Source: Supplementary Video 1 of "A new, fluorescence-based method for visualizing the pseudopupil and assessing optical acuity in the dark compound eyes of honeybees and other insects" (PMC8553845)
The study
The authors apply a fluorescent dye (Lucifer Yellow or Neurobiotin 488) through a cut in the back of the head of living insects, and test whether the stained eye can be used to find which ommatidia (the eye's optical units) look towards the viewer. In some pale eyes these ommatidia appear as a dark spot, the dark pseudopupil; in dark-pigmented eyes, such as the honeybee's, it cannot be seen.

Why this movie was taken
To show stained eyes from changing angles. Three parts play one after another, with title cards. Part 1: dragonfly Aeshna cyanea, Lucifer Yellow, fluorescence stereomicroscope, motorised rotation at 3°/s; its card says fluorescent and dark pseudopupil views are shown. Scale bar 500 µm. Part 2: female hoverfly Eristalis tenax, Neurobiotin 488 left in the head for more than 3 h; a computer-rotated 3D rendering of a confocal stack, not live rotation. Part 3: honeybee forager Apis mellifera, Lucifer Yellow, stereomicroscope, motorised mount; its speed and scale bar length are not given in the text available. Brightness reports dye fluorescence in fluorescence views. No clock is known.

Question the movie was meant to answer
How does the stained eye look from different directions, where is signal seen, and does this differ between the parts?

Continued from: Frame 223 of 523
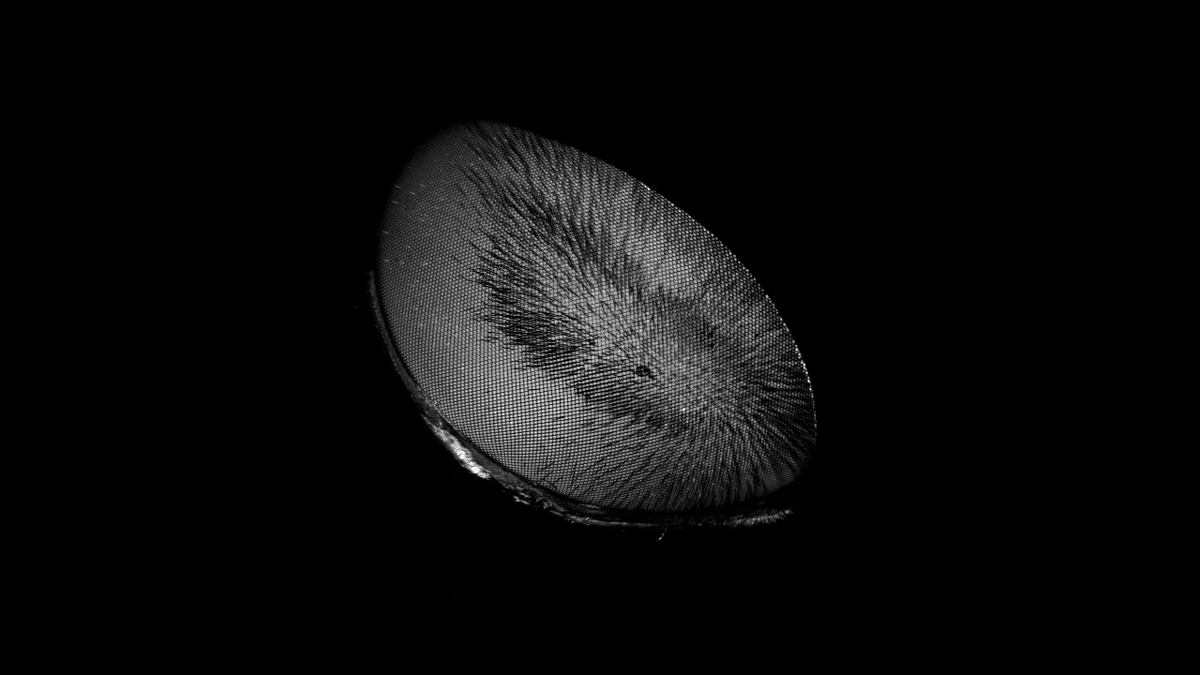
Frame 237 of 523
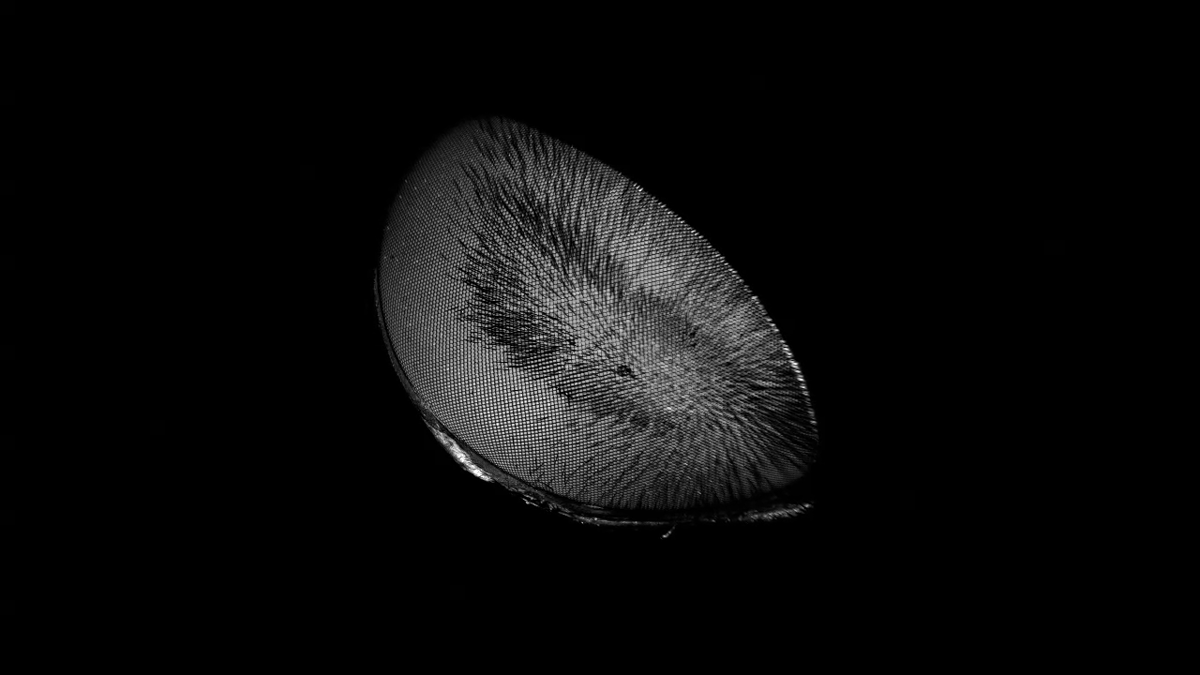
The hoverfly's corneal signal stays in the same lenses as the rendering turns, with no sign of a pseudopupil passing between facets. The ringed spot, the dim patch beside the upper hair band and the bands themselves move together.

The hair pattern now supports the shadow reading more strongly. The streaks stay printed on the cornea, and no corresponding dark hairs become visible as the surface tilts. They probably record where non-fluorescent hairs blocked light during the original scan. The streaks fan out from a region near the ringed spot, and this centre turns with the eye, so it probably marks where the surface faced the objective. Emission guided out by Neurobiotin-filled photoreceptors would be expected near there, yet those facets are only diffusely mottled.

Lenses at the far rim now look brighter and beaded, while those on the opposite side dim slightly. Overall brightness holds nearly steady at its new, lower level, so these are local effects of viewing angle.

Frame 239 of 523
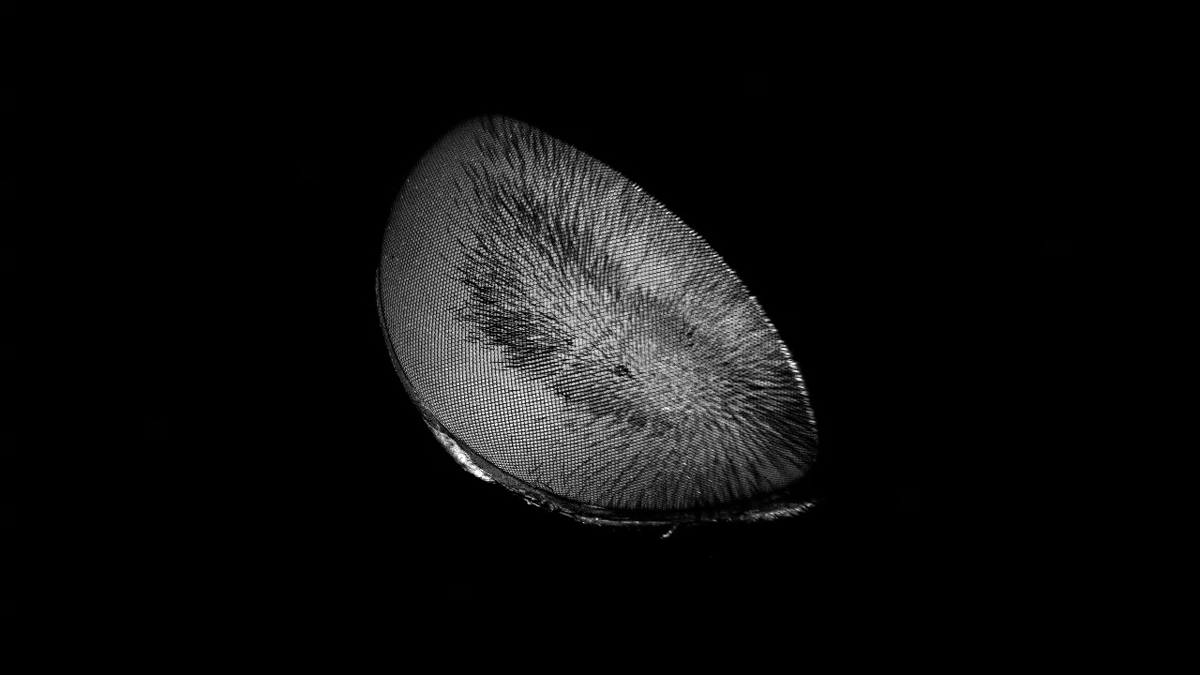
The hoverfly's eye shows no biological change over this very short step: the lens rows, both hair bands, the ringed spot and the dim patch beside the upper band keep their places relative to one another and shift together only minutely.

The whole view brightens abruptly by about a fifth from one frame to the next, hairy and hair-free lenses and the head-cuticle strip alike. Because the stack is already recorded, this cannot be dye uptake or a photoreceptor response. It undoes the equally sudden dimming seen earlier in the turn, so the volume is probably drawn differently over a limited range of angles, and brightness on either side of these jumps should not be compared as staining.

The brightening is broad and does not pick out a compact group of facets, even around the centre of the fanning streaks. The visible signal therefore still describes the cornea, probably its lens cuticle, and leaves Neurobiotin loading of the photoreceptors untested.

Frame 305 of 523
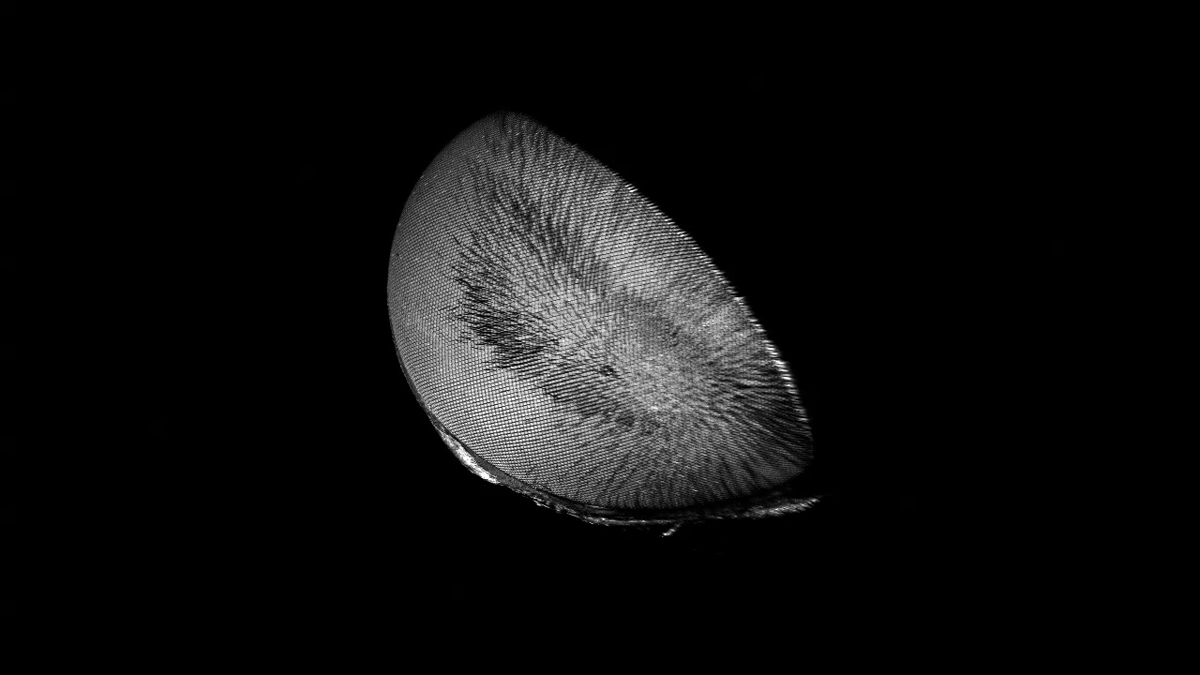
The hoverfly's cornea keeps its pattern as the rendering tilts to an extreme and swings back: the ringed spot, hair bands and lens rows return in reverse order. The hair-free lenses brighten towards the extreme and partly dim on the return, so their brightness follows viewing angle rather than staining.

At the steepest tilt, neighbouring lenses merge into lines and those at the far rim become short dashes. This is probably the stack's poorer depth resolution, so the dashes should not be read as crystalline cones or photoreceptor columns.

My earlier statement that no compact facets outshine the rest needs qualifying: a few tiny bright flecks sit near the centre of the fanning streaks and stay with the tissue. That is where guided Neurobiotin emission would be expected, but also where a corneal surface facing the objective could reflect excitation light. They are too small and faint to establish a pseudopupil.

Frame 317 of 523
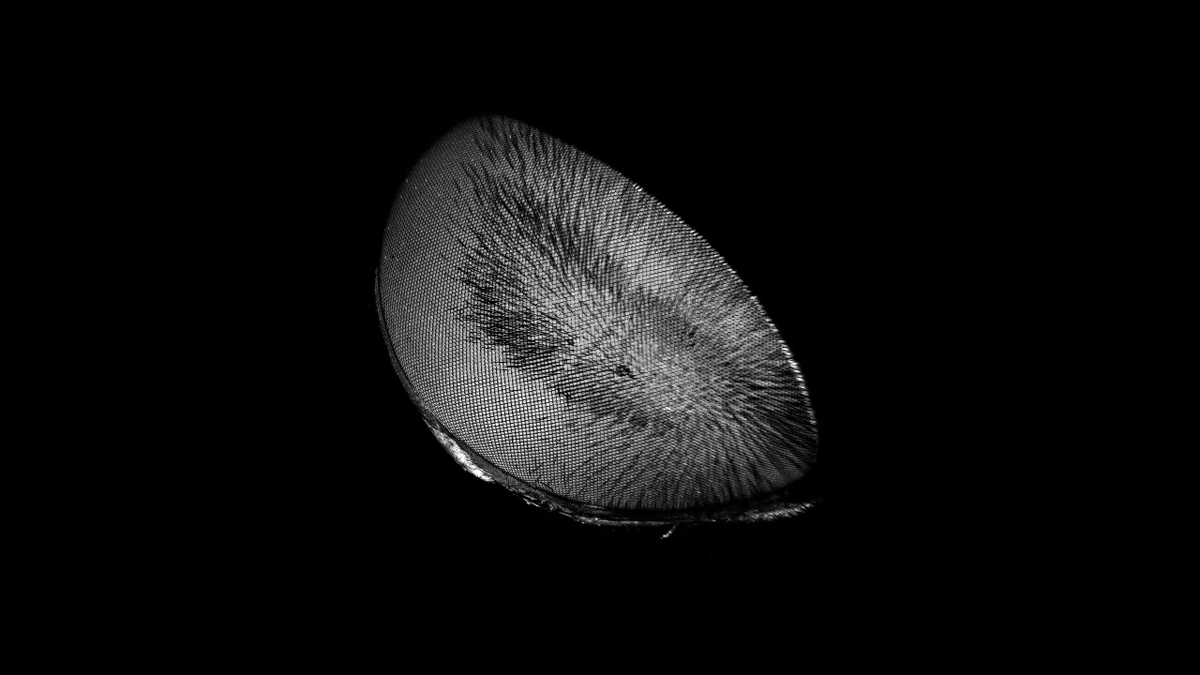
The hoverfly's eye shows no biological change. The ringed spot, hair bands, dim patch and tiny bright flecks keep their places among the same lenses as the rendering turns steadily, and no compact bright group passes from facet to facet. The flecks in particular stay near the ringed spot, but in a recorded stack this cannot tell guided Neurobiotin emission from a corneal reflection.

The hair-free lenses toward the margin opposite the beaded rim dim gradually as they open to view, while lenses near the lower hair band stay bright. This again follows rendering angle, not staining. The streaks of the upper band lengthen and separate as that region becomes less foreshortened, as expected for shadows lying along the cornea.

Beyond the dimming lenses, a thin edge continuous with the bright head-cuticle strip comes into view. It is probably the cuticular rim anchoring the eye to the head, so the lens array appears to end there. Photoreceptor loading remains untested.

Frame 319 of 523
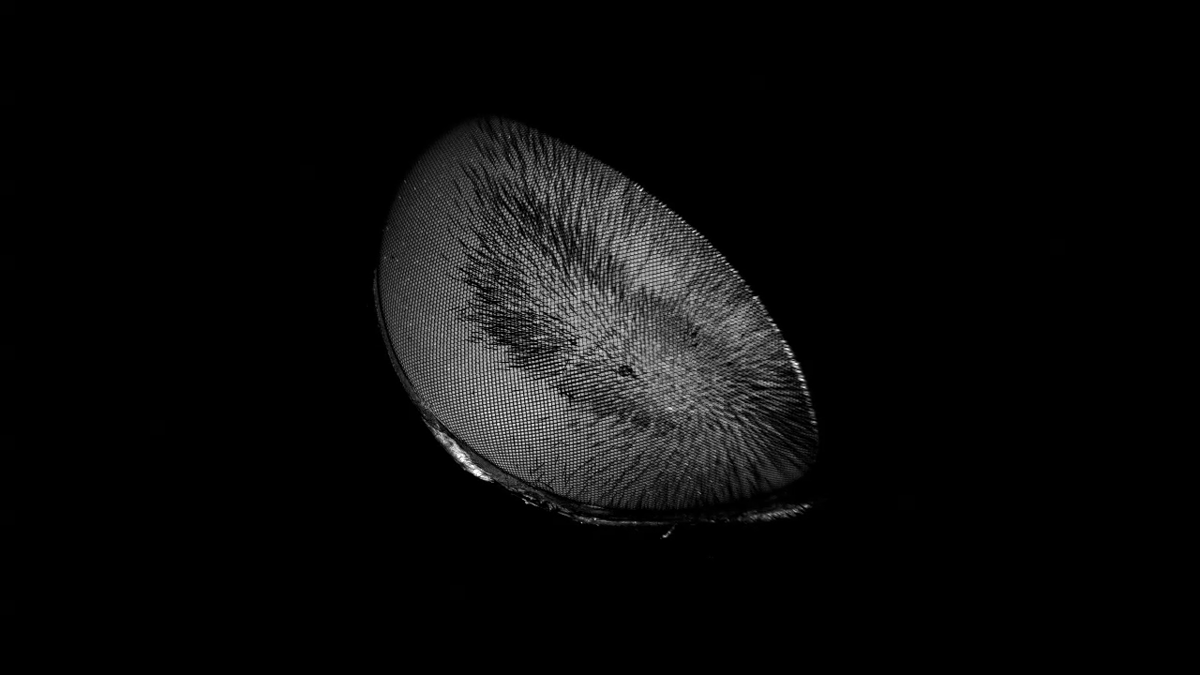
The hoverfly's eye shows no biological change over this very short step: the lens rows, hair bands, ringed spot and dim patch keep their places relative to one another while turning minutely together.

Lenses dim by nearly a fifth in a single frame, in hairy and hair-free regions and in the head cuticle alike, and the tiny flecks near the ringed spot become less conspicuous too. The jump comes at the same tilt where the view suddenly brightened on the outward swing, so it belongs to the way the volume is drawn at that angle. In a stack already recorded it cannot be dye bleaching, dye loss or a photoreceptor response. The slower dimming of hair-free lenses before it is also tied to viewing angle, but is a separate, gradual effect. The flecks' weakening therefore says nothing about whether they are guided Neurobiotin emission or a corneal reflection. No compact group of facets emerges as the corneal signal falls, so photoreceptor loading remains untested.

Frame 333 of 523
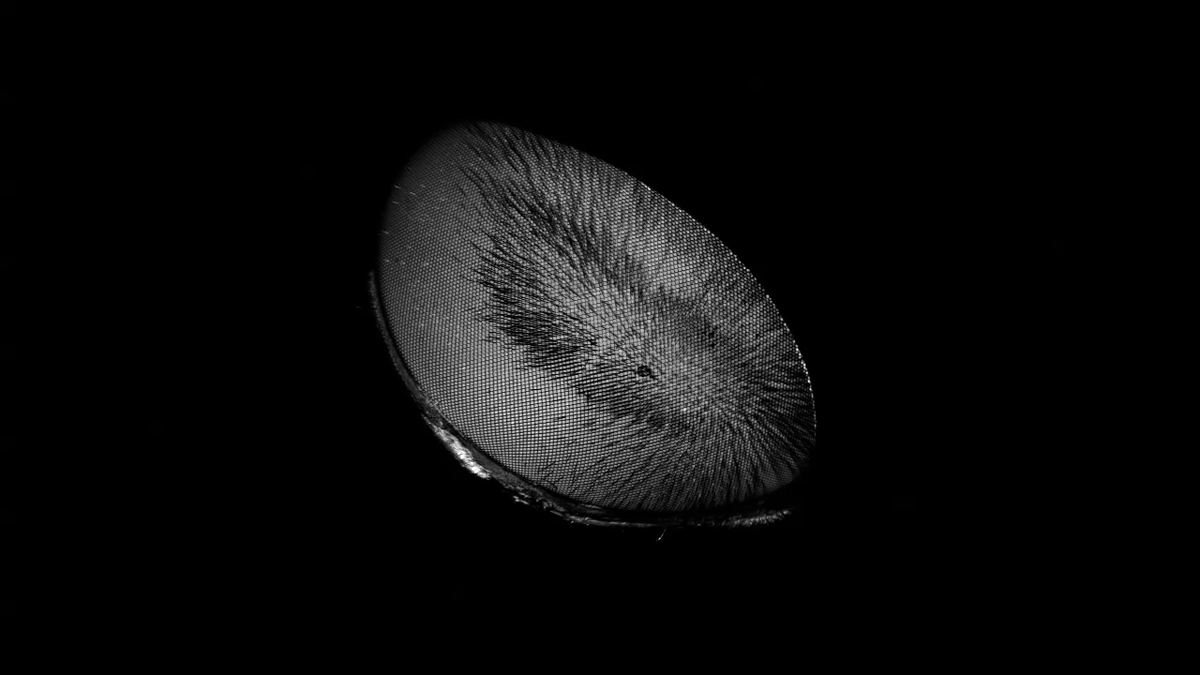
The hoverfly's eye again shows no biological change: the ringed spot, the dim patch beside the upper hair band and the streaks keep their places among the same lenses as the rendering turns steadily. The corneal signal still passes to no new facets.

The hair-free side opens further, and a few isolated bright specks near its outer margin stretch into short, roughly parallel dashes. Their growth with tilt fits small bright points blurred along the scan's depth axis, perhaps glints or debris on the cornea. Sparse hairs or deeper ommatidial structures are less likely, since most neighbouring lenses show no such dashes, but one channel cannot exclude them.

The beaded lenses along the opposite rim become less conspicuous as they turn, so their beading also depends on viewing direction and does not mark heavier Neurobiotin staining. No compact group of facets emerges, leaving photoreceptor loading untested.

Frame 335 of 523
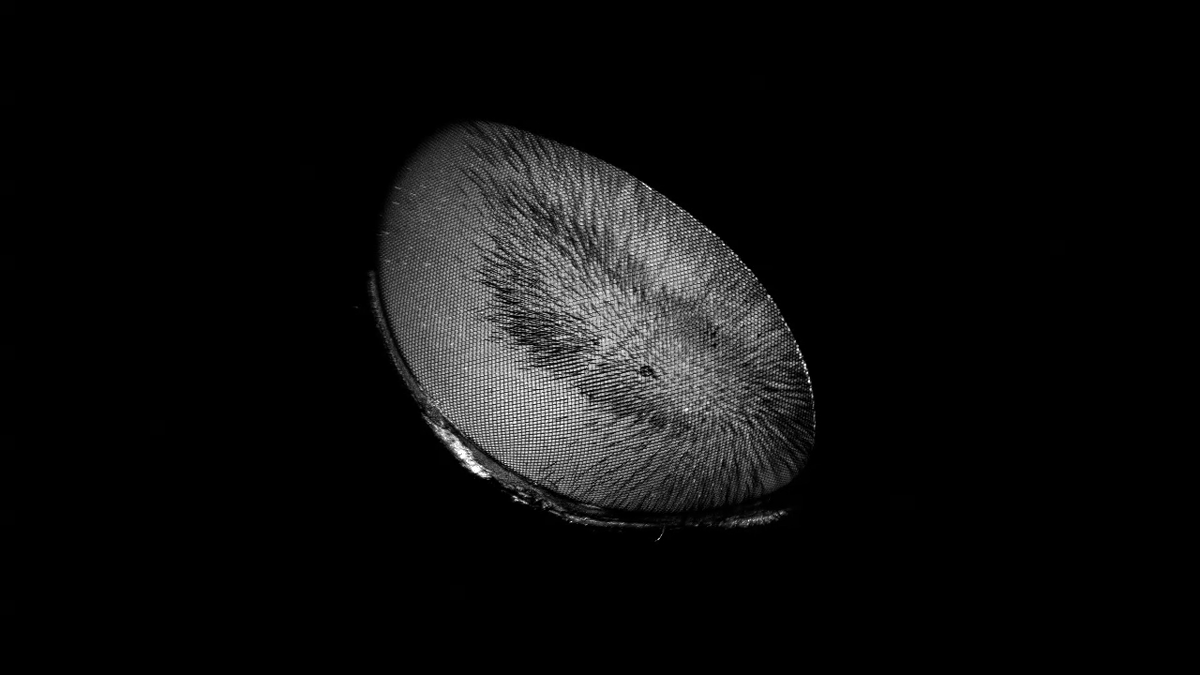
The hoverfly's eye shows no biological change over this very short step: the lens rows, both hair bands, the ringed spot and the dim patch turn minutely together, and no signal passes between facets.

The whole view brightens by about a fifth in one frame, in hairy and hair-free regions and in the head cuticle, while lenses toward the outer hair-free margin stay comparatively dim. The jump comes at the same tilt as the first sudden dimming on the outward swing, now in reverse, so brightness again follows how the volume is drawn at each angle. In a stack already recorded, it cannot be dye uptake or a photoreceptor response.

The tiny flecks near the ringed spot become more conspicuous as their neighbouring lenses brighten, so their visibility probably follows the same rendering change. They still do not form a compact bright group of facets. The cornea therefore continues to dominate the signal, and guided Neurobiotin emission from the photoreceptors remains undemonstrated.

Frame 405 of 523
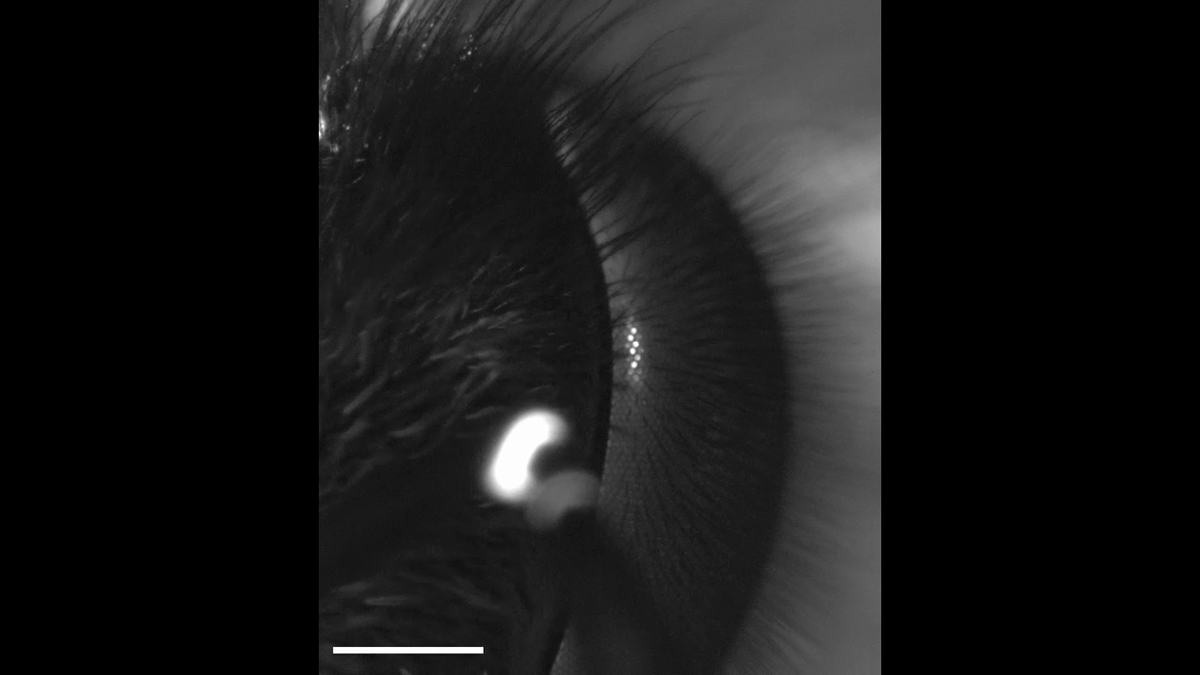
The honeybee's eye sends light to the viewer from only about ten neighbouring ommatidia, next to its inner margin, while almost all its other facets stay dark. This confinement, never seen in the hoverfly's broadly glowing cornea, is what Lucifer Yellow in photoreceptors should produce: emission guided along each fused rhabdom leaves through its own lens, and screening pigment blocks stray light. The brightest facets sit in the middle and fainter ones surround them, as expected when optical axes diverge gradually from the viewing direction. A corneal glint could look similar, so slip between facets during rotation is still needed.

The cluster is elongated along the eye's long axis. Honeybee ommatidial axes are known to diverge less vertically than horizontally, so more facets in a column can face the viewer, although foreshortening probably narrows the group too. The large blurred glow lies outside the eye, near the antenna, and is probably an out-of-focus glint or dye there, not a pseudopupil.

The hoverfly ended without any signal passing between facets.

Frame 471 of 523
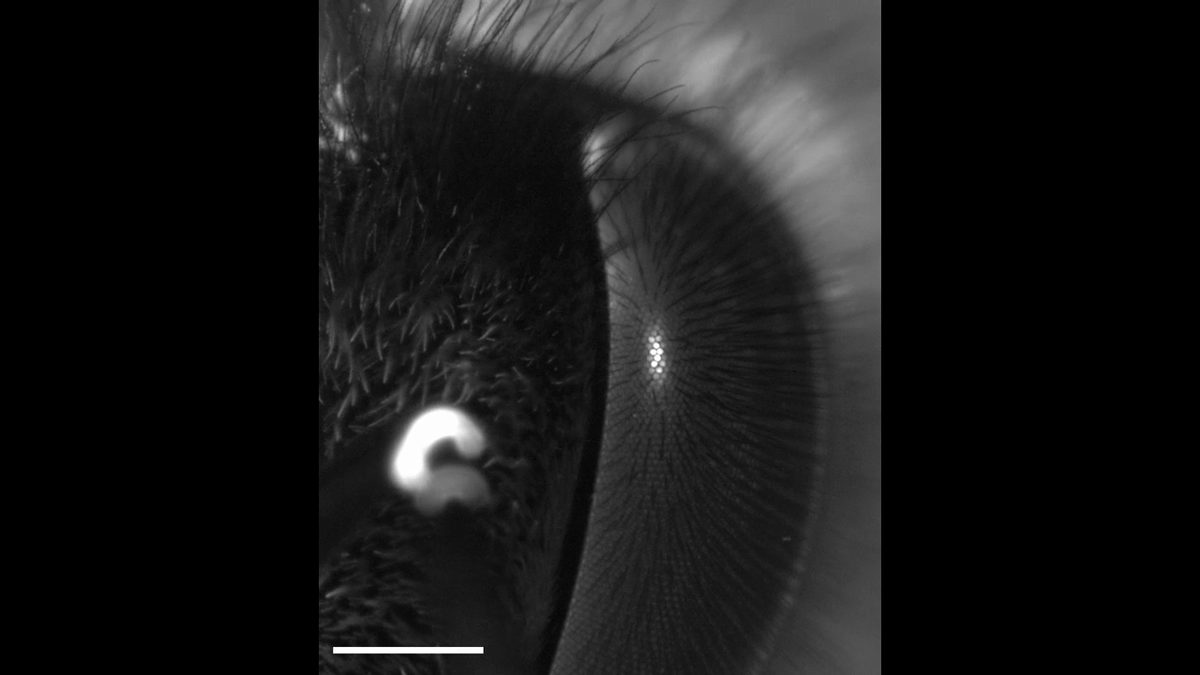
The honeybee's eye hands the role of facing the viewer to ommatidia farther from its inner margin. As the head turns, the bright cluster roughly doubles its gap from that margin. Opening of the foreshortened strip explains part of this, but the brightest lenses also change, so signal is probably slipping between facets, as light guided out of Lucifer Yellow-filled photoreceptors should. The cluster stays bright and confined, unlike the fading dragonfly core. It shortens by about a fifth along the eye while its width changes little. Foreshortening across the eye would not shorten it this way, so these more lateral ommatidia may diverge more steeply along the column, or the dye may load them unevenly.

Dark interommatidial hairs radiate from the cluster, appearing shortest there, and this centre travels with it, unlike the hoverfly's printed streaks. Hairs probably stand along the local corneal normal, so optical axes here lie close to it. A corneal reflection would sit there too, so it remains possible if excitation light leaks through.

The blurred arc shifts away from the eye with the antenna, so it probably belongs to an antennal joint.

